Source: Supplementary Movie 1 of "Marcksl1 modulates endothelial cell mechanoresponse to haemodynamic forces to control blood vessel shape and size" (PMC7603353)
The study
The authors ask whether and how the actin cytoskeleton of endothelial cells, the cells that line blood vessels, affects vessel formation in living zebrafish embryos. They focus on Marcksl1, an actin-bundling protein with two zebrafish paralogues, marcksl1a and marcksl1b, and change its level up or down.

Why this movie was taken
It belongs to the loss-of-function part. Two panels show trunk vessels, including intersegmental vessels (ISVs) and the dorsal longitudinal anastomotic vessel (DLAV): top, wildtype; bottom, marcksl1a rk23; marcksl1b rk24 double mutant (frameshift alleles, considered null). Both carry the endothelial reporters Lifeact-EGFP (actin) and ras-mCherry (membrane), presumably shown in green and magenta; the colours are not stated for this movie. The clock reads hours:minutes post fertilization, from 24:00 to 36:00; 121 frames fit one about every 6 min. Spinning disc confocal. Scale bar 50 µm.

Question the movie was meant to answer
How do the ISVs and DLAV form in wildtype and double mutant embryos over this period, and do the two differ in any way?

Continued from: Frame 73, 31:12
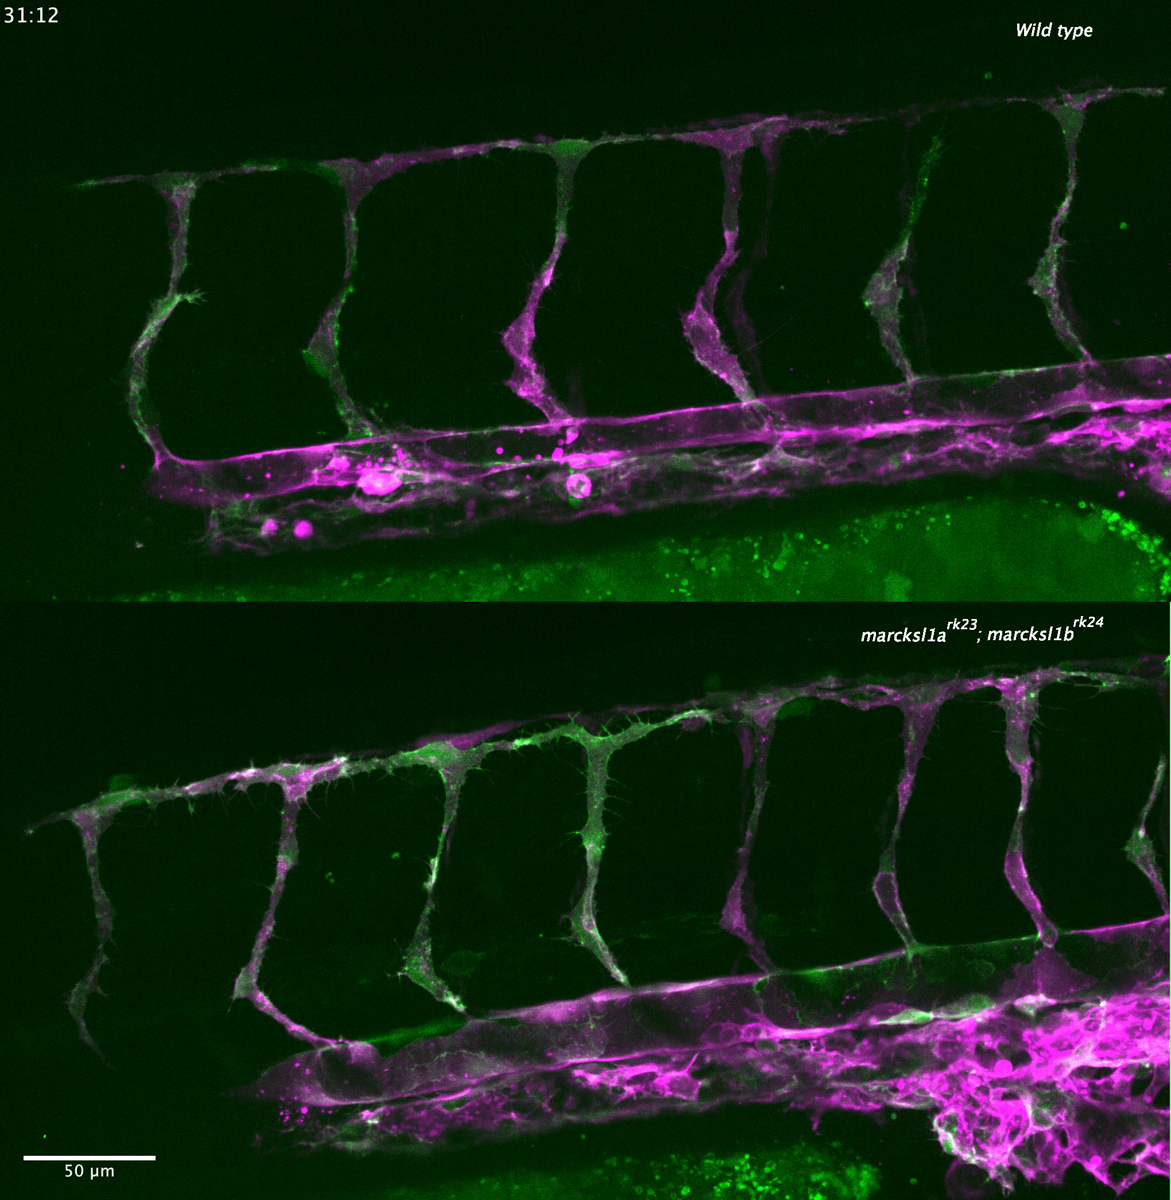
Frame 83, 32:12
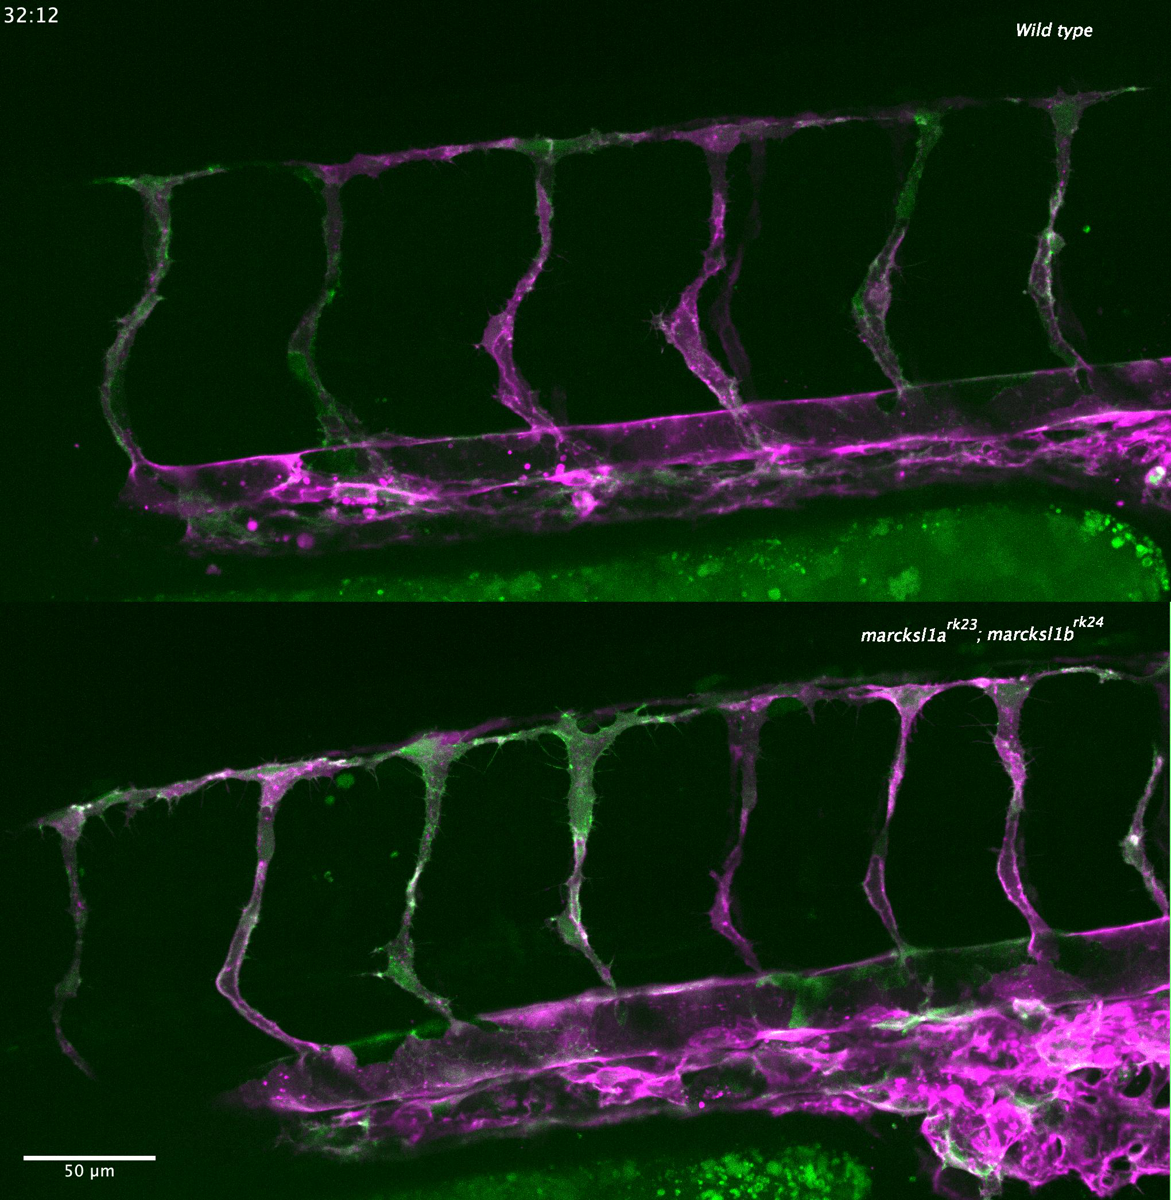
The remaining DLAV gap closes in wildtype as the delayed ISV catches up: its Lifeact-rich leading cell climbs the last few micrometres, thickens and lies against the dorsal strand by about 31:48-32:12, while its membrane-rich sister stays lower down. Fusion itself cannot be seen.

At a central wildtype ISV-DLAV junction, an endothelial cell divides within the connected network. It rounds up by 31:36, splits into two rounded daughters by 31:42, and keeps an actin-rich boundary between them to 32:12 while one daughter spreads along the strand. The vessel below thins to a thread during rounding but stays attached.

In the mutant, the second most anterior ISV, narrowed to a cord at 31:12, regains paired walls near its bend by 31:48 and then along much of its lower half. This probably reflects renewed inflation from the aorta, although no flow through the ISV is visible. Its walls are regular, without obvious ballooning. Mutant dorsal cells still bear filopodia, and one front's arms now enclose small gaps, so remodelling continues.

Beside an anterior wildtype ISV base, a spiky cell rises across the aorta and forms a second root by about 32:12, suggesting a secondary venous sprout. The ring-shaped body near the vein persists.

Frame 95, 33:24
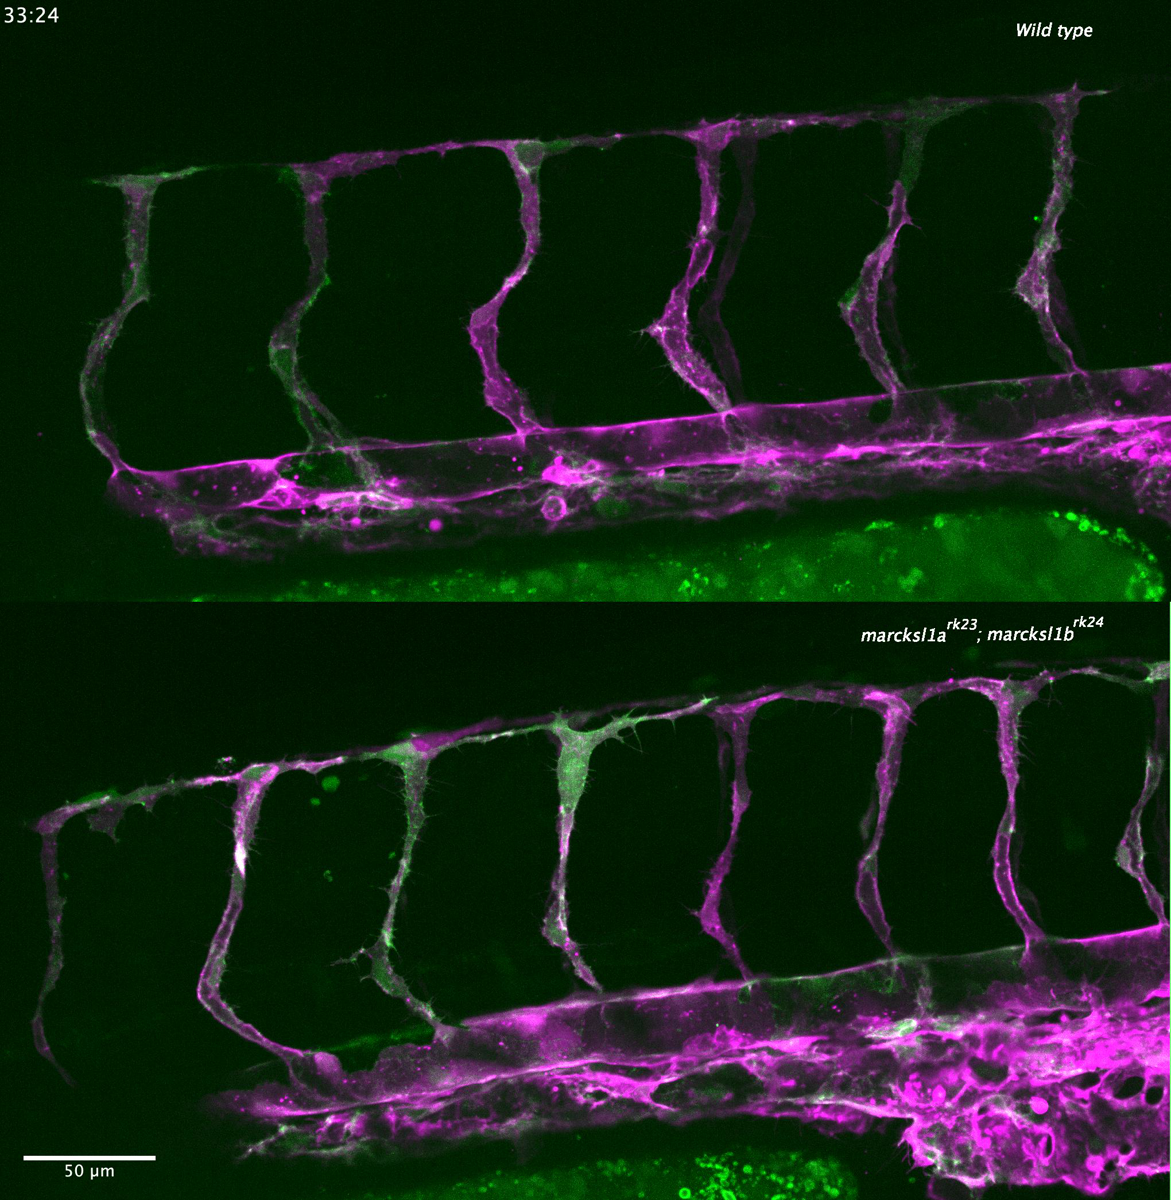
Lumen formation spreads in the mutant but is not yet stable. The second ISV from the posterior edge, already open in its lower half, gains paired walls almost up to the DLAV by 32:48-33:00, then its upper part narrows by 33:24 while the lower part stays open. Pressure from the aorta probably opposes endothelial cortical tension, though flow in the ISV is not visible and focus could contribute. The walls stay smooth, so this segment shows no ballooning without Marcksl1. The instability is not confined to the mutant: the most posterior wildtype ISV, with paired walls at its bend around 32:00-32:30, becomes solid and filopodial by 33:18.

Venous endothelium appears to be secondary sprouting in both embryos. In other work this begins around 30-32 hpf, and the sprouts commonly connect to ISVs whether these later become arteries or veins (PMC6737902). A Lifeact-rich stub on the mutant vein lengthens into a thin process across the aorta by 33:00. In wildtype, the second root of the anterior ISV is now distinct and leads toward the vein.

In the late-joining wildtype ISV, the ras-mCherry-rich lower cell climbs roughly 20 µm, following its leader. Filopodia remain prominent on the central mutant ISV, though its small dorsal gaps open or collapse.

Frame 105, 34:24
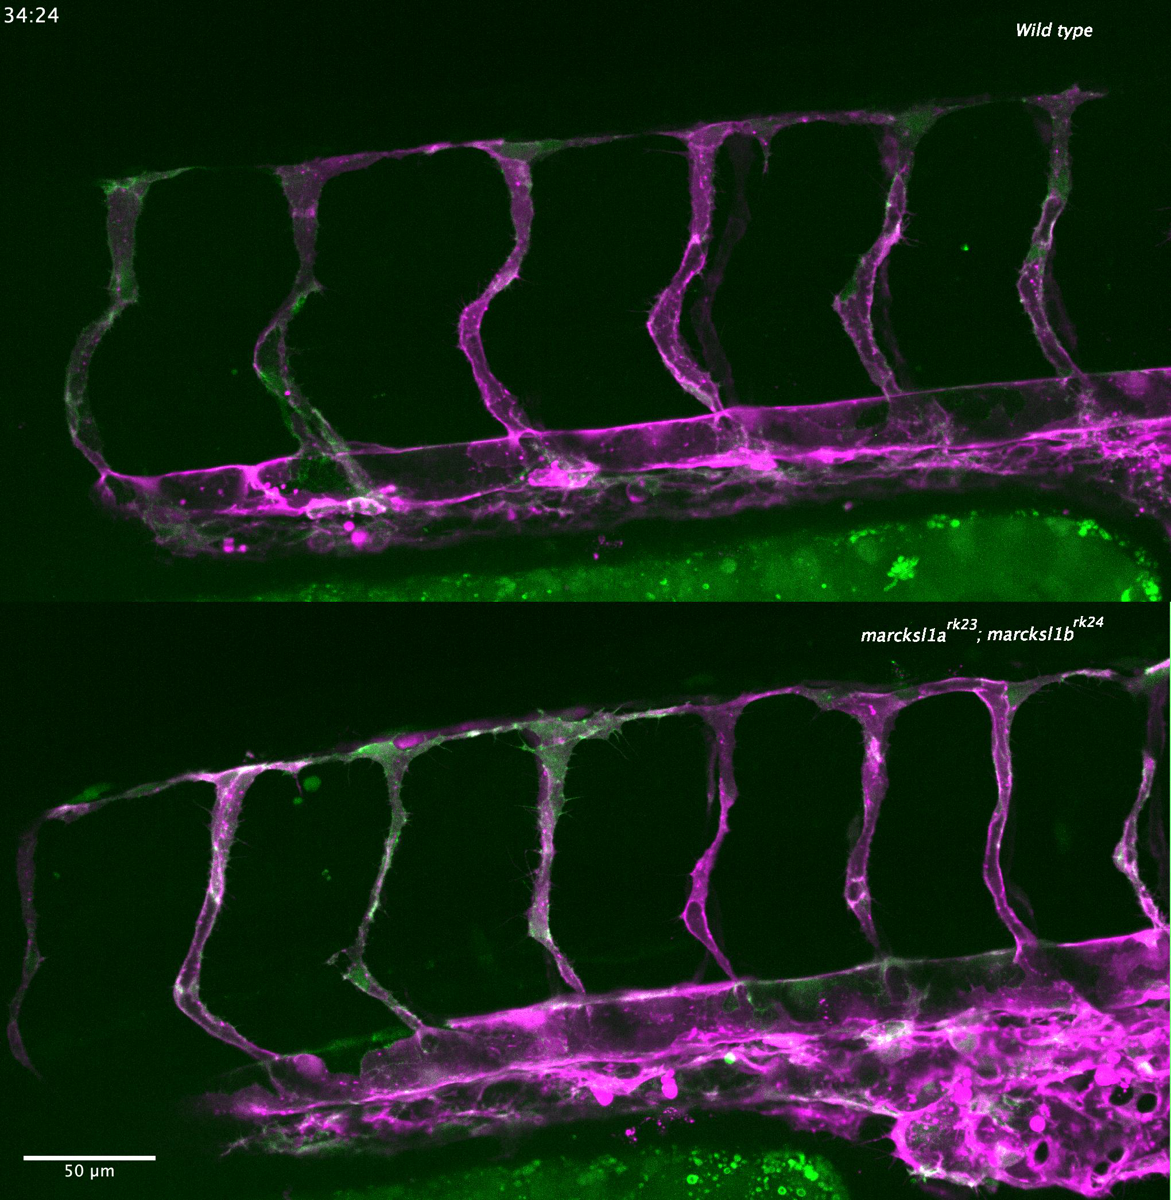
Lumen formation now advances in both genotypes. In wildtype, several ISVs gain clearer paired walls in their lower halves; the most posterior one, solid at 33:42, reopens from about 34:06, while the central ISV loses its spiky side protrusions, suggesting a shift from migration to tube shaping. In the mutant, the third ISV from the posterior edge develops paired walls further up by 34:06-34:12, but its base is narrow and cross-walls bound a pocket near its bend at 34:24. This probably reflects separate luminal compartments not yet joined, though focus could contribute. I see no clear ballooning without Marcksl1.

The mutant's central dorsal cell divides: it rounds up, brightens in Lifeact and loses most filopodia by 33:36-33:42, and at 33:48 an actin-rich boundary crosses it, separating upper and lower daughters that respread with filopodia by 33:54. Cortical rounding, cleavage and renewed protrusion thus do not require either paralogue.

Rounded ras-mCherry-positive cells change place between frames in the mutant vein from about 33:36, probably carried in the circulation. The wildtype anterior ISV keeps two roots, now better outlined, strengthening the venous-connection reading. The mutant venous process persists without clear further advance.

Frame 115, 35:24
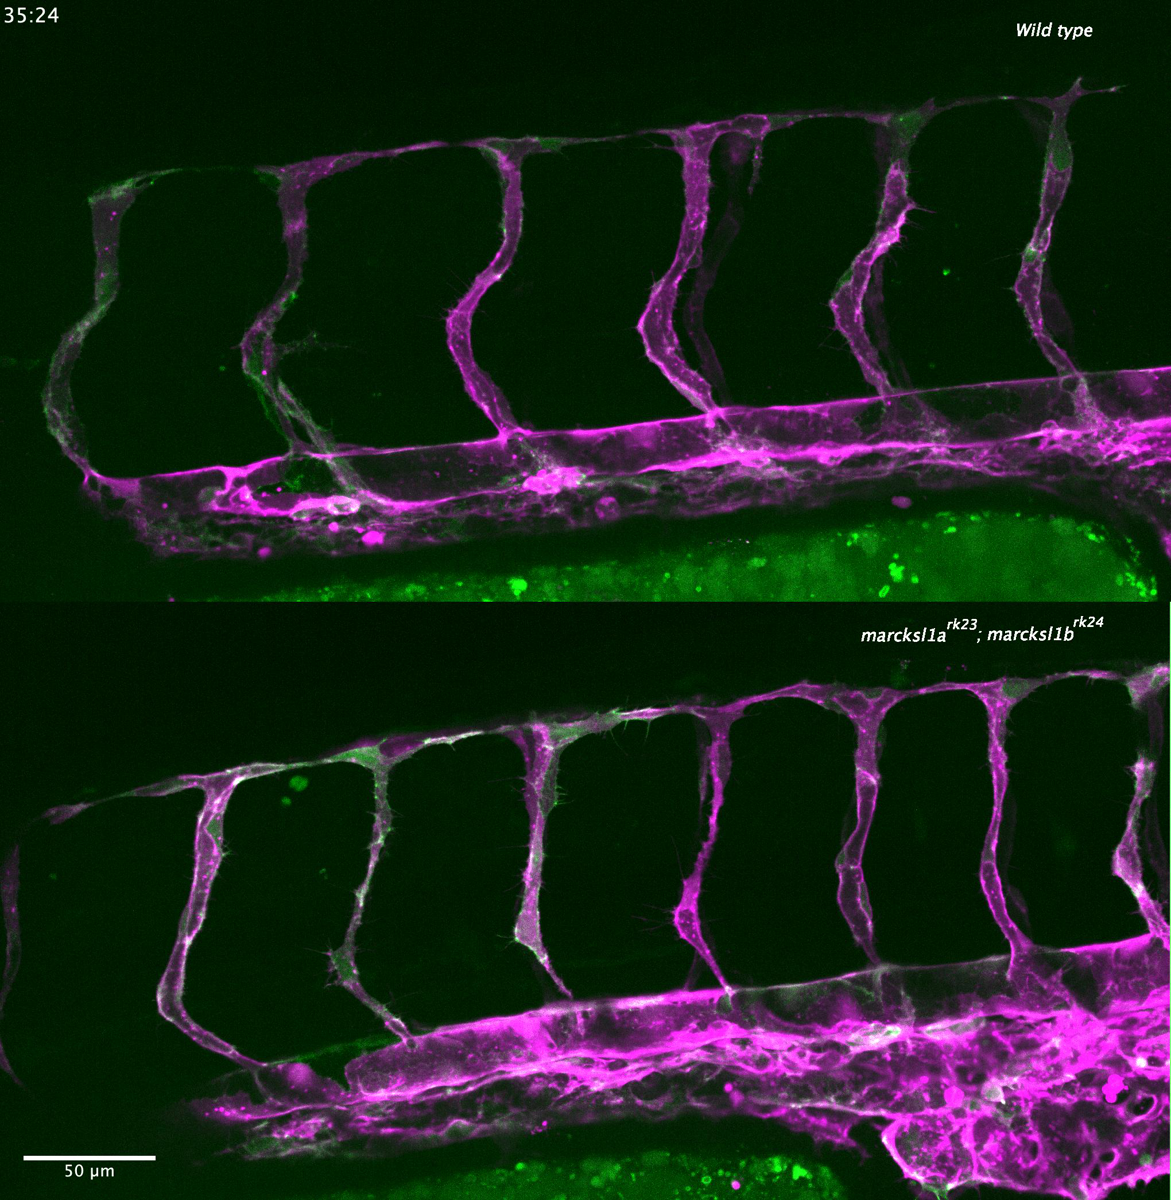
Lumens in the mutant ISVs inflate and deflate, but one now stays open. In the third ISV from the posterior edge, paired walls spread up from the bend to the upper third by 34:54, and the segment remains about 8-9 µm wide to 35:24, with one cross-wall still near its bend and another higher up, probably cell-cell boundaries or compartments not yet joined. The second ISV, open along most of its length at 34:24, becomes a thin cord in its upper half. The pocket at the fourth ISV's bend shrinks by 34:54, lengthens by 35:06-35:12, then shrinks again as filopodia radiate from it. The third most anterior original ISV opens along its lower third from 34:36 to 35:12 and narrows again by 35:24. Low or uneven pressure against cortical tension could explain this, though focus may contribute. The second most anterior original ISV stays open.

In wildtype, central and posterior ISVs widen steadily, averaging about 7-10 µm, and the most posterior one stays open. Several mutant segments look thinner, but one embryo per genotype cannot settle whether Marcksl1 is responsible.

The two-rooted wildtype ISV sends out a fine filopodial side branch. A dense process from the vein reaches the most posterior wildtype ISV's base by about 35:06, probably a venous connection.

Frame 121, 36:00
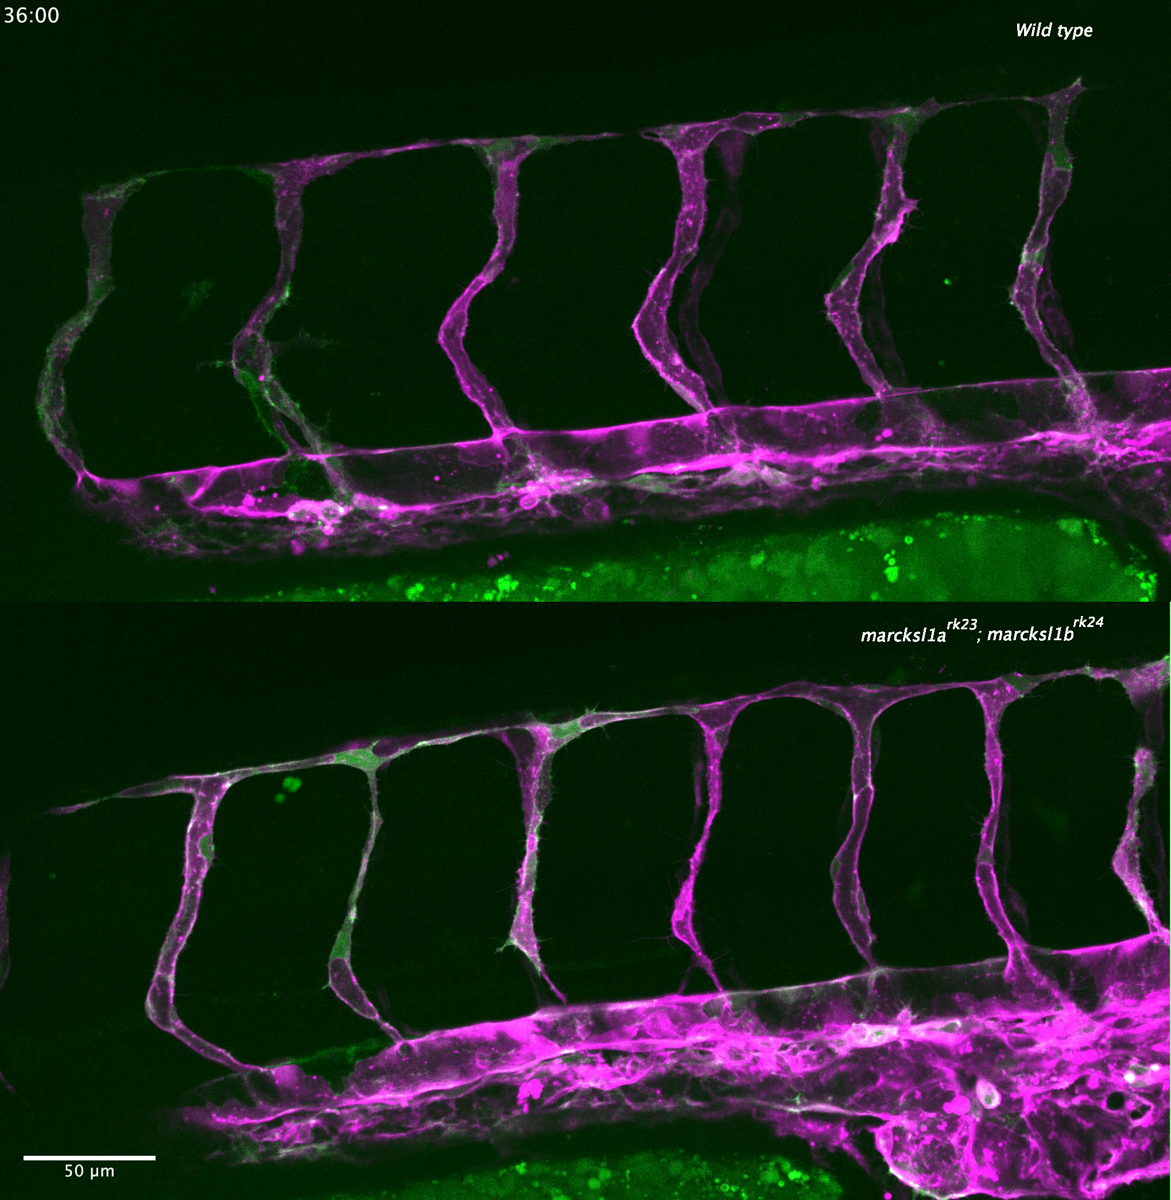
Endothelial cells end the movie with the ISV-DLAV framework built in both embryos and several tubes now continuous. In the mutant, the third ISV from the posterior edge matures furthest: by 35:36 the wall across its bend has gone and its upper segment has opened, so paired walls run from just above a narrow base to the DLAV, crossed only by a boundary higher up. This fits separate luminal compartments joining. The neighbouring DLAV also shows paired walls. The third most anterior original ISV reopens along its lower third by 35:48, loses most side filopodia and keeps a cord above a Lifeact-EGFP-rich cell. The second ISV from the posterior edge is open in its lower half, while the fourth's pocket stays slim. The mutant's venous process has shortened.

The two-rooted wildtype ISV keeps its filopodial side branch and extends another protrusion opposite it.

Sprouting, division, dorsal joining and lumen opening thus do not require either paralogue. Outer ISV width averages about 5.8-9.9 µm in six wildtype ISVs and 5.2-8.5 µm in six mutant ones. The slightly thinner mutant tubes could mean that Marcksl1 helps set diameter, perhaps through cortical mechanics, but stage, axial level, overlap and single embryos limit this comparison.

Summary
Endothelial cells climb from the aorta as ISVs, join as the DLAV, then turn these cords into tubes. At 24:00, both embryos have separate sprouts whose Lifeact-rich filopodia probe the tissue, and cells already move through the mutant vein. By about 27:00, tip cells reach the dorsal trunk and spread sideways. Mutant neighbours make contact from about 27:36-28:06, and two central wildtype ISVs at about 29:00. Late sprouts then catch up: a short mutant ISV reaches a neighbour at about 29:48, while a stalled wildtype cell divides at 30:06 and its leading cell meets the DLAV by about 32:12. Cells also divide in a wildtype sprout (27:18), in the wildtype DLAV (31:42) and in the mutant dorsal row (33:48). Paired walls suggest lumens from about 26:00-27:00, but these repeatedly open and narrow in both embryos, probably as blood pressure works against cortical tension, though no flow through the ISVs is visible. From about 34:00 wildtype tubes widen, and one mutant ISV opens almost from aorta to DLAV by 35:36. Meanwhile, venous sprouts reach some wildtype ISV bases, seen first as a second root at about 32:12.

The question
The movie answers the first part clearly: both embryos sprout, extend, divide, join dorsally and open lumens, so none of these steps strictly requires Marcksl1a or Marcksl1b (24:00, 28:30, 31:12, 36:00). It answers the comparison only partly. Mutant tips advance and connect at least as early, so no migration defect is evident. At 36:00 outer ISV width averages about 5.8-9.9 µm in six wildtype ISVs and 5.2-8.5 µm in six mutant ones, without ballooning. Narrower tubes would fit a role for Marcksl1 in setting diameter, but the ranges overlap, and stage, axial level and one embryo per genotype prevent a firm conclusion.

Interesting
First, early lumens open and close in both genotypes: a central wildtype ISV (open 25:48-27:00, closed by 28:30), the most posterior wildtype ISV (closed at 33:18-33:42) and several mutant ISVs (30:00-36:00). Intermittency is thus not a mutant trait in itself; unstable pressure or unjoined compartments could explain it, and one mutant ISV stays open once its internal walls clear. I am fairly sure of the shape changes, less of the cause. Image junctions and plasma dye in both genotypes, then alter heart rate.

Second, filopodia often fade as smooth paired walls appear, in the wildtype central ISV by 34:24 and an anterior mutant ISV by 36:00, and return where a pocket shrinks. Endothelial actin may shift from protrusion to cortex as tubes form. The coincidence is fairly clear, but causation is a guess. Count filopodia against lumen width, and test whether blocking flow preserves them.

Third, a stalled wildtype sprout resumes climbing within minutes of its cell dividing (30:06-31:12), with a Lifeact-rich cell, probably the upper daughter, leading and the other following later. Division may release a fast leader, or the order may be chance, since the most posterior wildtype sprout also divided at 27:18 before rising. The division and restart are clear; the link is speculative. Block mitosis in single stalled sprouts and see whether they still climb.

